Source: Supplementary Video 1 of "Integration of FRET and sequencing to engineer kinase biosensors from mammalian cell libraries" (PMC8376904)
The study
The authors build FRET biosensors for tyrosine kinases in which the kinase domain itself is fused to the sensor (self-activating FRET, "saFRET"), for use in screening sensor libraries in mammalian cells.

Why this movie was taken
It is a test of the starting Fyn sensor. Cultured human cells (HEK 293T by the methods; not labelled in the movie) express the sensor: ECFP and YPet flanking an SH2 domain and a Fyn substrate peptide, with a Fyn kinase domain at the end. Left panel (KA): active kinase domain. Right panel (KD): kinase-dead version. PP1, an inhibitor of Src-family kinases including Fyn, is added during filming; a "PP1" label is printed beside the clock after addition. Colour shows the ECFP/FRET emission ratio (bar 0.1 to 0.4; hot = high, cold = low), designed to be higher when the substrate is phosphorylated; brightness reflects fluorescence intensity. Widefield time-lapse, printed clock 0 to 36 min. Scale bars 10 µm.

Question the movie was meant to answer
What is the sensor's ratio in each panel, and does it change over time after PP1?

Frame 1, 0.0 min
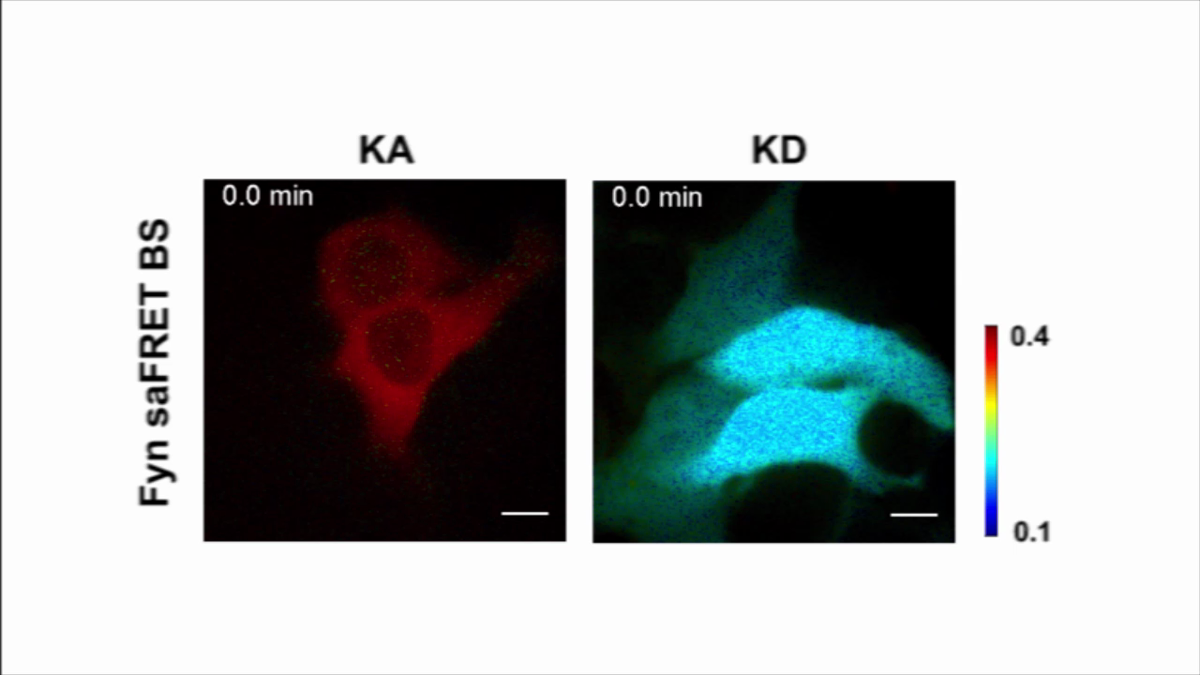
These cells are reporting a balance between a tyrosine kinase and the phosphatases that oppose it. Each sensor molecule carries its own Fyn kinase domain, which can phosphorylate the substrate peptide in the same chain or in a neighbouring one. The SH2 domain then binds the phosphotyrosine, and the resulting refolding changes the spacing or orientation of ECFP and YPet, so FRET falls and the ECFP/FRET ratio rises; a sister sensor of this design works the same way and reverses on dephosphorylation (PMC11048185). PP1 occupies the kinase's ATP pocket, so adding it will test whether the high-ratio state needs continuing catalysis.

PP1 is not yet present, and the two versions already differ. The KA cells fill the top of the scale, at about 0.36 or above, consistent with a largely phosphorylated sensor; their true ratio could lie beyond the scale's limit. The KD cells read about 0.2, so endogenous kinases appear to add little, although this baseline need not mean zero phosphorylation. Bright KD cells (about 0.19) and dim ones (about 0.21) have similar low ratios despite very different sensor levels, which argues against expression setting the ratio. In the KA cells the sensor fills the cytoplasm and is sparser in the rounded nuclei, probably because a fusion of about 100 kDa enters them poorly; the few off-ratio points there are likely low-signal noise.

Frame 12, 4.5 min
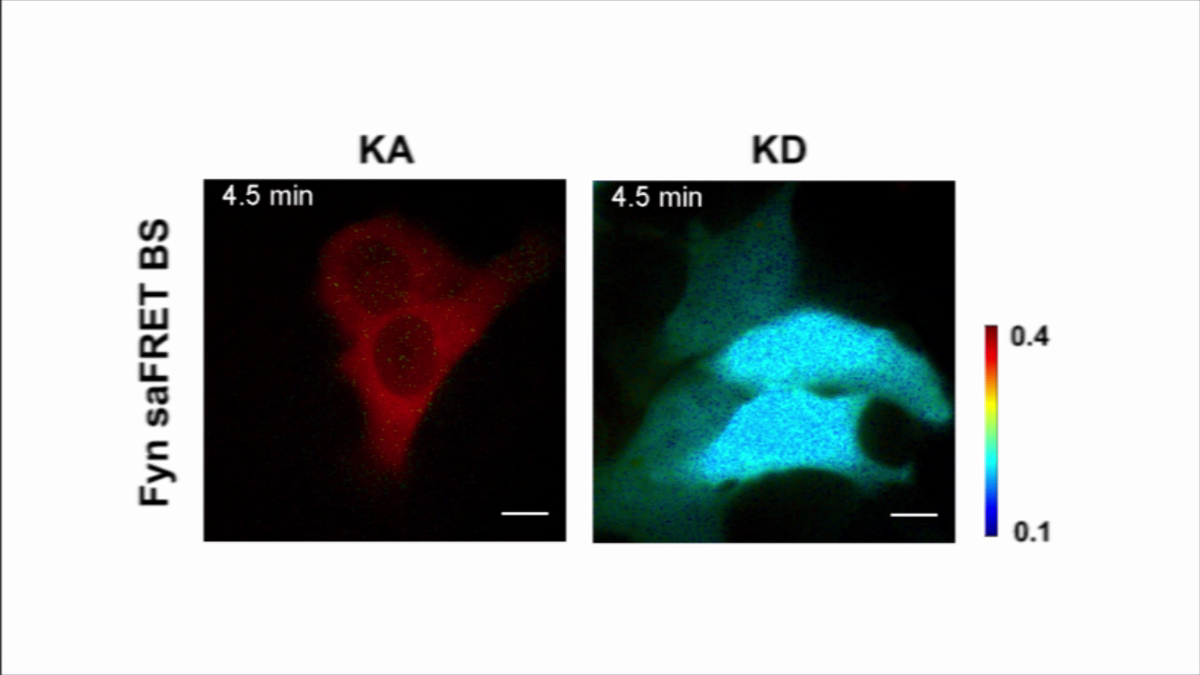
Both sensors look steady before PP1 arrives, but only the KD cells can show it precisely. KD stays near 0.2 through 4.5 min. The KA cells stay at the top of the scale, at about 0.36 or above, where nearly every point reads the same and even the usual noise disappears. The sensor is therefore at the display's ceiling, and any rise, or a modest fall within the top step, would go unseen. The area the cells cover barely changes, and the lower KA cell's tip lengthens slightly.

For KA, a lasting high state means phosphorylation and dephosphorylation are either balanced or both slow. The high reading cannot tell continuous cycling from a stable phosphorylated pool, in which the bound SH2 domain probably shields the phosphotyrosine from phosphatases. Blocking the kinase should separate these: the faster the phosphatases work on the sensor, the sooner the ratio should fall.

The steady KD cells show no sign of endogenous kinases gradually phosphorylating the substrate. They also argue against marked YPet bleaching, which would raise the ratio without any signalling, so this is a usable baseline for the drug.

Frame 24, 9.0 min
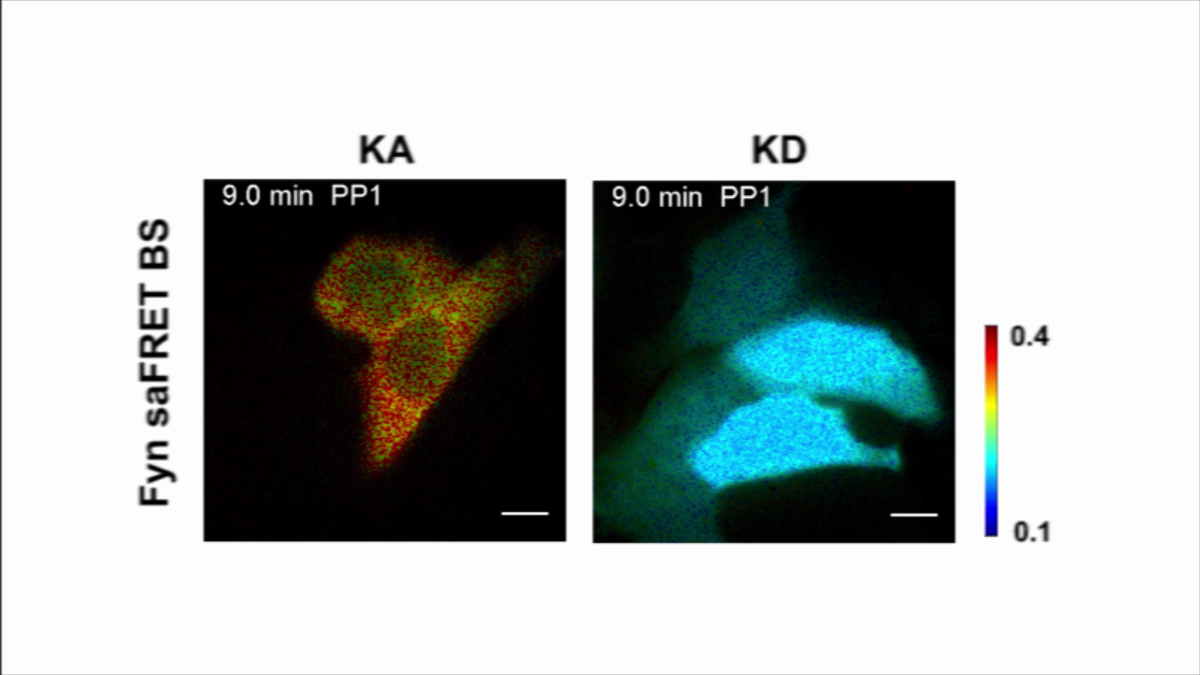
PP1 has tipped the KA sensor toward dephosphorylation. The KA cells still read at the top of the scale at 6.0 min and dip faintly at 7.5 min, but by 9.0 min they average about 0.32, with a mixture of about 0.27 to 0.37. Phosphatases must therefore have been able to act on the sensor, so keeping the ratio high required the kinase to rephosphorylate it. SH2 binding must release often enough to expose the phosphotyrosine; single ZAP70 SH2 domains, for comparison, stay bound for only about 0.1 s (PMC8892339). The fall spans both cells but is uneven: the nuclei read lowest, though their dim signal makes this uncertain, while the lower cell's tapered tip stays highest, at about 0.33. The 7.5 min dip precedes the KA panel's PP1 label, although the KD panel already carries it, and the scale's ceiling could hide an earlier start, so the exact lag is unclear.

The KD cells stay near 0.2, dipping slightly at most, so a direct optical effect of the drug is unlikely to explain the KA fall. Cells in both panels begin to pull in their edges after holding their area steady through 6.0 min, so shape change alone does not lower the ratio. Inhibition of endogenous Src-family kinases at adhesions could cause this, as could disturbance from adding the drug.

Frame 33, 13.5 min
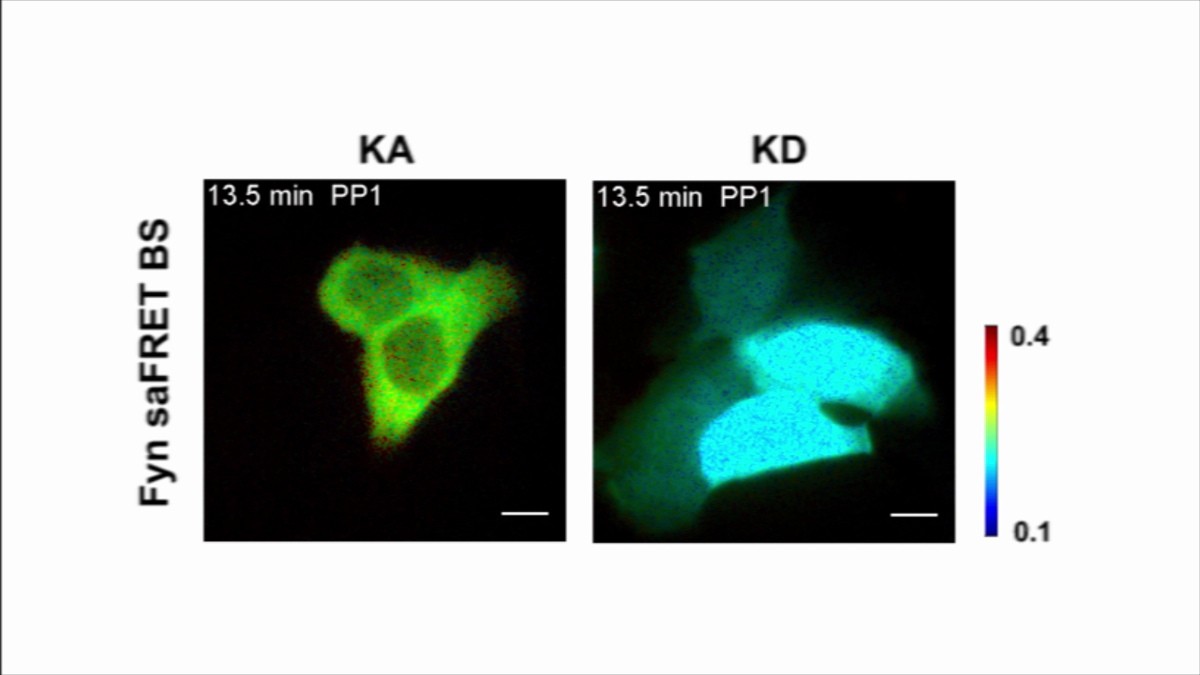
Phosphatases have now stripped much of the KA sensor while PP1 holds its kinase domain in check. The ratio falls at each step, from about 0.32 at 9.0 min to 0.29, 0.27 and then 0.26 at 13.5 min. That is roughly three-quarters of the displayed distance from the KA plateau to the KD level, although the plateau sat at the scale's ceiling, so the true fall may be larger. The steps shrink, as expected when a finite phosphorylated pool drains. Since this time course also includes drug entry, dephosphorylation itself must take minutes or less.

Both KA cells drop, but the lower cell's tapered tip lags: it reads about 0.31 against 0.29 elsewhere in the cytoplasm at 10.5 min, and the difference has nearly closed by 13.5 min. The lag covers the tip's well-filled interior as well as its thin margins, so weak edge signal does not fully explain it. Local phosphatase activity could be lower there, or kinase inhibition slower; the movie cannot tell which. The cytoplasm now matches the nuclei, so the nuclei's earlier lower look is not a lasting difference.

The KD cells end about 0.01 higher than before PP1, still near 0.2, so the fall needs an active kinase domain. Cells in both panels keep retracting, including the KA cells' long extension, so this response does not depend on the sensor's own kinase activity.

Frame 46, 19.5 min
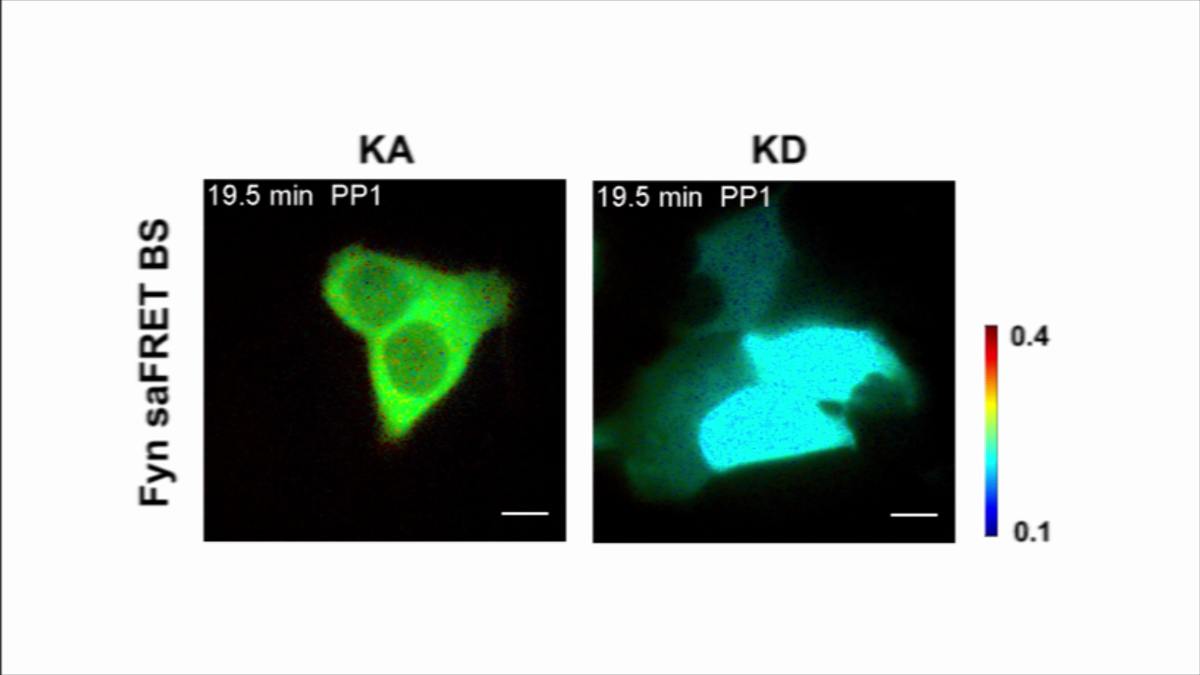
The drain of phosphorylated KA sensor has slowed almost to a stop. The ratio slips from about 0.26 to 0.25, much less than in the preceding minutes, and both cells become more uniform as their remaining higher-ratio patches fade. Most of the sensor that phosphatases can reach has probably been dephosphorylated.

KA still reads above KD, at about 0.2. Some kinase may escape PP1, so that residual phosphorylation balances the phosphatases, or a slower pool may be protected by SH2 binding. The active and kinase-dead domains could also give different unphosphorylated baselines. The ratio alone cannot separate these. KD now holds flat, about 0.01 above its level before PP1, so it shows no PP1-driven fall.

The KD cells keep reshaping: a concave bay opens in one bright cell's margin, and a notch forms in the dim neighbour. Across the bay a much dimmer sheet, still carrying sensor, continues out to the cell's earlier edge. The bright cytoplasm has therefore probably thinned and withdrawn there, leaving a flattened margin, though a weakly expressing cell underneath could look similar. The ratio holds throughout, so reshaping and sensor readout remain separable.

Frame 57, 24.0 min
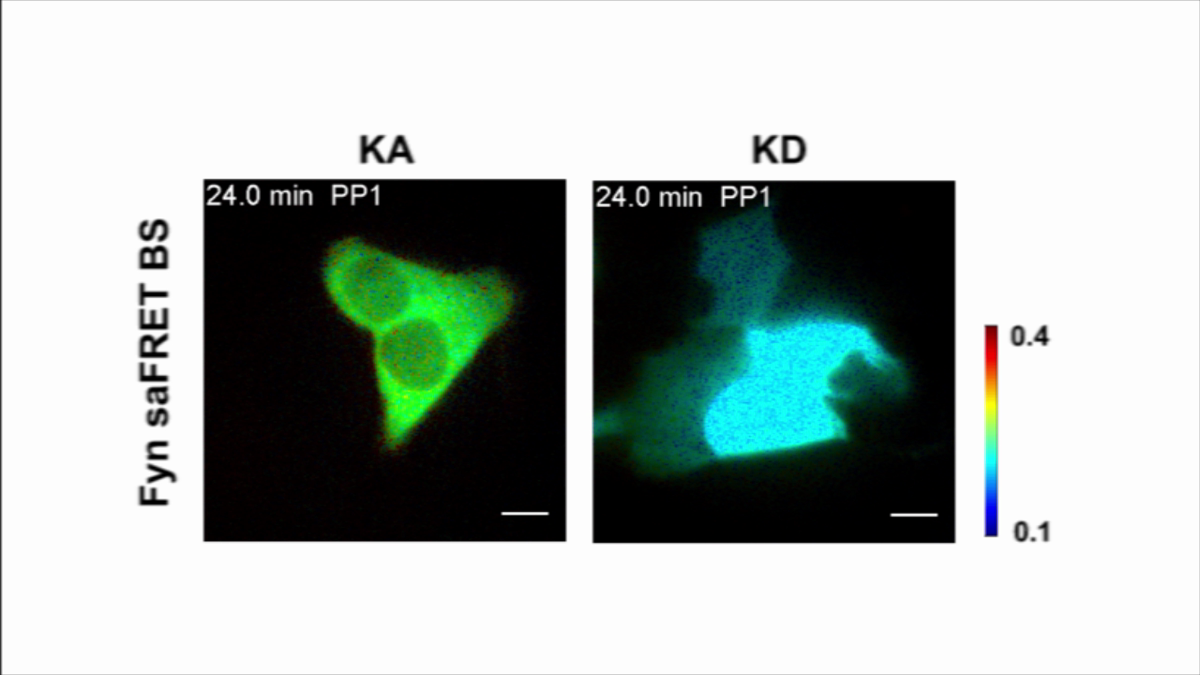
The KA sensor has settled at a new, lower steady state. Its ratio stays near 0.25 from 19.5 to 24.0 min, with any further fall no larger than measurement noise, and both cells remain nearly uniform. A slowly draining, SH2-protected pool would have to empty too slowly to show over these minutes. Residual kinase activity balanced by phosphatases, or a higher unphosphorylated baseline in KA, fits a flat level more simply, but the ratio still cannot choose between them.

The KD cells stay near 0.2. They slip back slightly at 24.0 min but remain a little above their level before PP1. This small upward offset runs opposite to dephosphorylation and could come from slight YPet bleaching or from the cells' changing thickness.

The bright KD cells keep remodelling: the thin bridge between the bay and a small neighbouring gap gives way, and the two merge into a deeper indentation, probably as cytoplasm withdraws. The seam between these two bright bodies, clear at the start, can no longer be made out, as they now lie tightly together. The KA cells no longer simply retract; their lower tip lengthens slightly and the side arm fills out. Shape therefore keeps changing after the sensor's response has levelled off.

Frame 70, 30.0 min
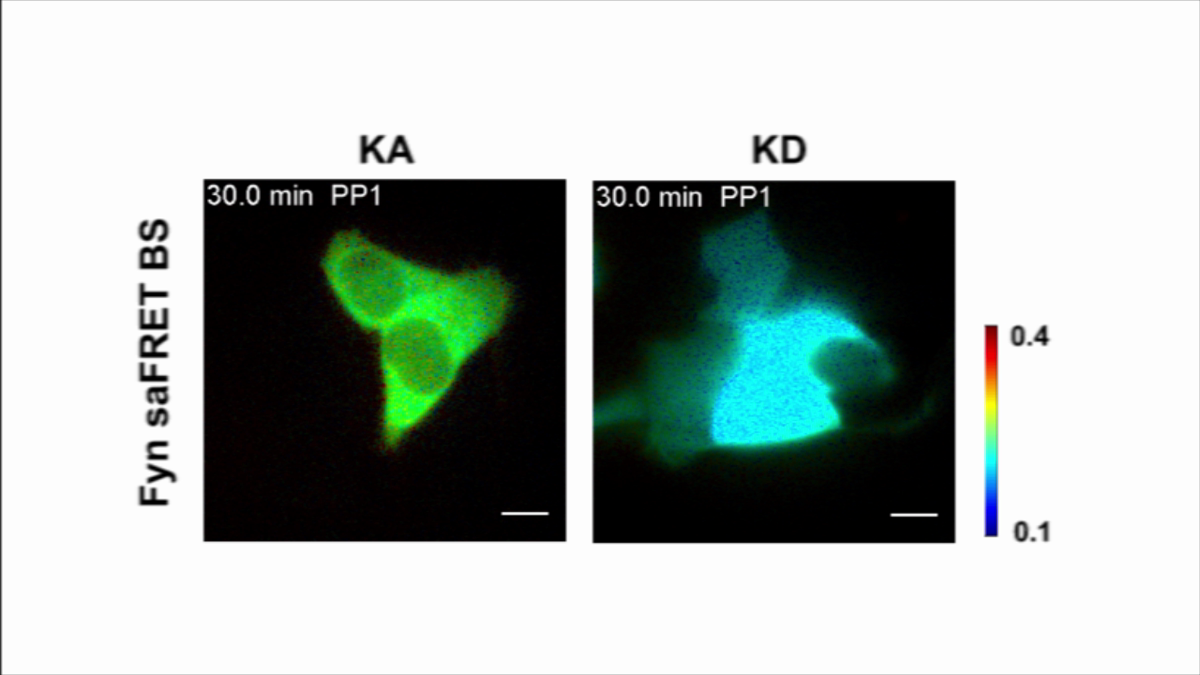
The KA sensor stays at its PP1-imposed level, near 0.25 through 30.0 min. About ten flat minutes give no sign of a slowly draining phosphorylated pool, and no sign that PP1 is losing its hold, since a recovering kinase should push the ratio back up. The KD cells also stay near 0.2. The remaining KA-KD gap is therefore stable, though its cause is still open.

Cell shape keeps changing in both panels. The bright KD region narrows as its border with the dim neighbour shifts inward, and its upper margin rounds. A thin process trailing from its lower corner becomes clearer; it has a hooked end and sweeps sideways between 24.0 and 30.0 min, so it is not fixed to the substrate along its length, though it may be a retraction fibre held farther out. The ragged bay becomes a smooth arc around a dim, rounded area about 15 µm across. That area carries sensor and developed from the dim sheet at the bright cell's own retracting margin, which favours thinned cytoplasm; a weakly expressing cell underneath remains possible, but a wholly unlabelled one does not explain its signal.

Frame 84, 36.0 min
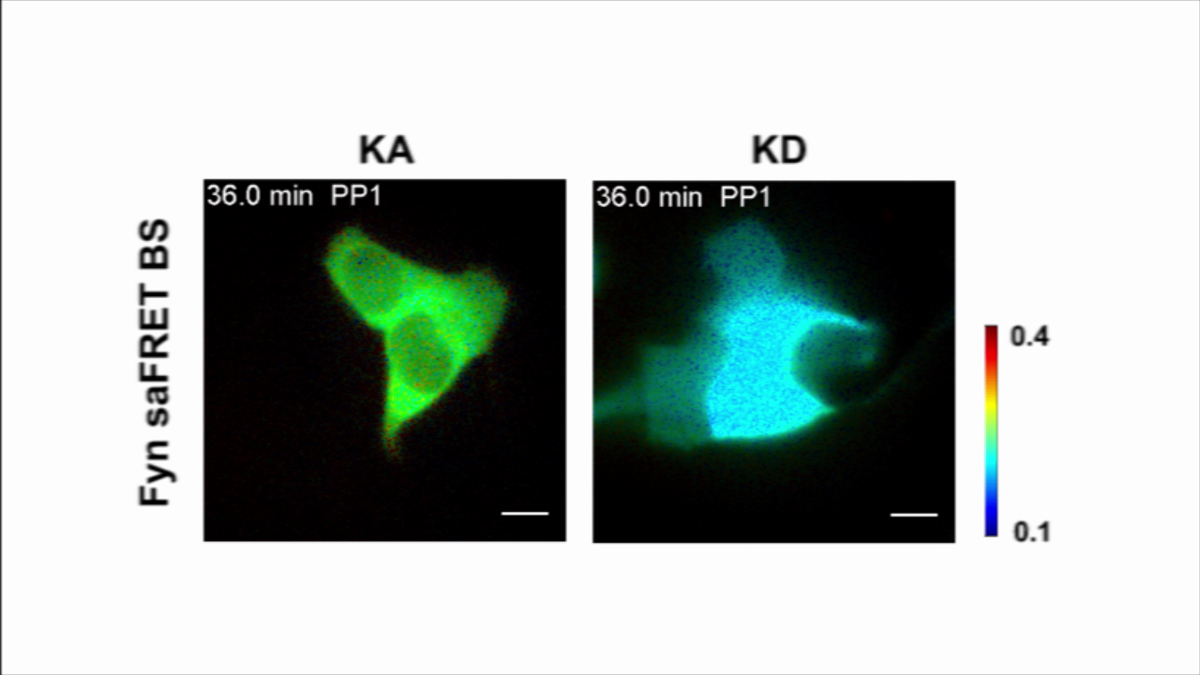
The KA sensor ends the movie held in its PP1-imposed state. Its ratio stays near 0.25 through 36.0 min while KD stays near 0.2, so neither kinase recovery nor further net dephosphorylation is visible. Overall, PP1 lowered KA from the top of the scale, about 0.36 or more, to 0.25 and left KD essentially unchanged, so the high ratio most simply depended on continuing activity of the sensor's own kinase domain. The residual KA-KD gap remains unexplained; a KA sensor with its substrate tyrosine mutated would show whether it is phosphorylation or a different baseline.

The bright KD cells may be under tension. Their ragged bay smooths and deepens into an arc, the lower corner sharpens to a point, and the process leaving that corner goes from hooked to nearly straight, as a retraction fibre would if pulled taut. Its far end leaves the field, so an anchor there is a guess. Contractile pull between attachments could shape the arc, while the dim, rounded margin within it persists. The KA cell's lower tip also draws out into a thin tail, without a ratio change. By now the KA pair covers about a quarter less area than before PP1, and the KD cells have shrunk at least as much.

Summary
The sensor reports the balance between its own Fyn kinase domain, which phosphorylates the substrate peptide, and cellular phosphatases, which reverse this. SH2 binding to the phosphotyrosine lowers FRET and raises the ECFP/FRET ratio. Before PP1, the KA sensor sits at the top of the scale (about 0.36 or above) and the KD sensor low (about 0.2), so high readings go with an active kinase domain. The KA ratio dips faintly at 7.5 min, averages about 0.32 at 9.0 min, reaches 0.26 by 13.5 min, and then stays near 0.25 from 19.5 to 36.0 min. With the kinase blocked, phosphatases probably drain most of the phosphorylated pool within minutes, and the SH2 domain must release often enough to let them. The lower KA cell's tapered tip lags slightly behind the rest. KD stays near 0.2, drifting up by only about 0.01, arguing against a direct optical effect of the drug. Cells in both panels hold their area until the drug is added, then retract by about a quarter or more, and reshaping continues after the KA ratio has levelled off.

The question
KA starts at about 0.36 or above (0.0 min), is falling at 9.0 min, and settles near 0.25 by 19.5 min, with no recovery at 24.0 or 36.0 min. KD reads about 0.2 in all these frames. The movie answers the question clearly for these cells: PP1 lowers KA and leaves KD essentially unchanged. The limits are in precision and scope. Values are read from a colour scale, and KA starts at its ceiling, so the starting ratio and total fall are lower bounds and the first minutes of the fall may be hidden. The addition time is uncertain because the PP1 label appears at 7.5 min in KD but 9.0 min in KA. Each panel is one field of a few cells, without a vehicle control. In the paper's Supplementary Video 2, the same parental sensor on a scale reaching 0.5 reads about 0.37–0.39 before PP1 and settles near 0.30, so the fall repeats but its endpoint varies.

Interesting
KA stops above KD (about 0.25 against 0.2, 19.5–36.0 min). Kinase escaping PP1 could sustain some phosphorylation, or the two kinase domains could give different baselines; some substrate-peptide sensors also become trapped in their bound state (PMC7000222). The gap is clear here, its cause open. A KA sensor with its substrate tyrosine mutated, and a PP1 dose series, would separate these.

The KA sensor loses most of its displayed excess ratio within roughly 6–10 min, implying that it cycles continuously before the drug. I am fairly confident of the turnover, but its rate is blurred by drug entry. PP1 binding might also reshape the active kinase domain directly, which KD would not reveal if its altered pocket binds PP1 poorly. Pervanadate, which blocks tyrosine phosphatases, should prevent a fall that is due to dephosphorylation; phosphatase knockdowns could identify the enzyme.

Cells in both panels retract, and a process trailing from the bright KD cells straightens by 36.0 min, possibly from contractile pull. PP1 may weaken adhesions by inhibiting endogenous Src-family kinases, but disturbance from adding the drug is equally possible: in Supplementary Video 3, kinase-dead cells also scallop their margins after the SYK inhibitor TAK-659, though without a clear loss of area. The retraction is clear, its cause speculative. Vehicle or the inactive analogue PP3, with labelled paxillin, would test this.

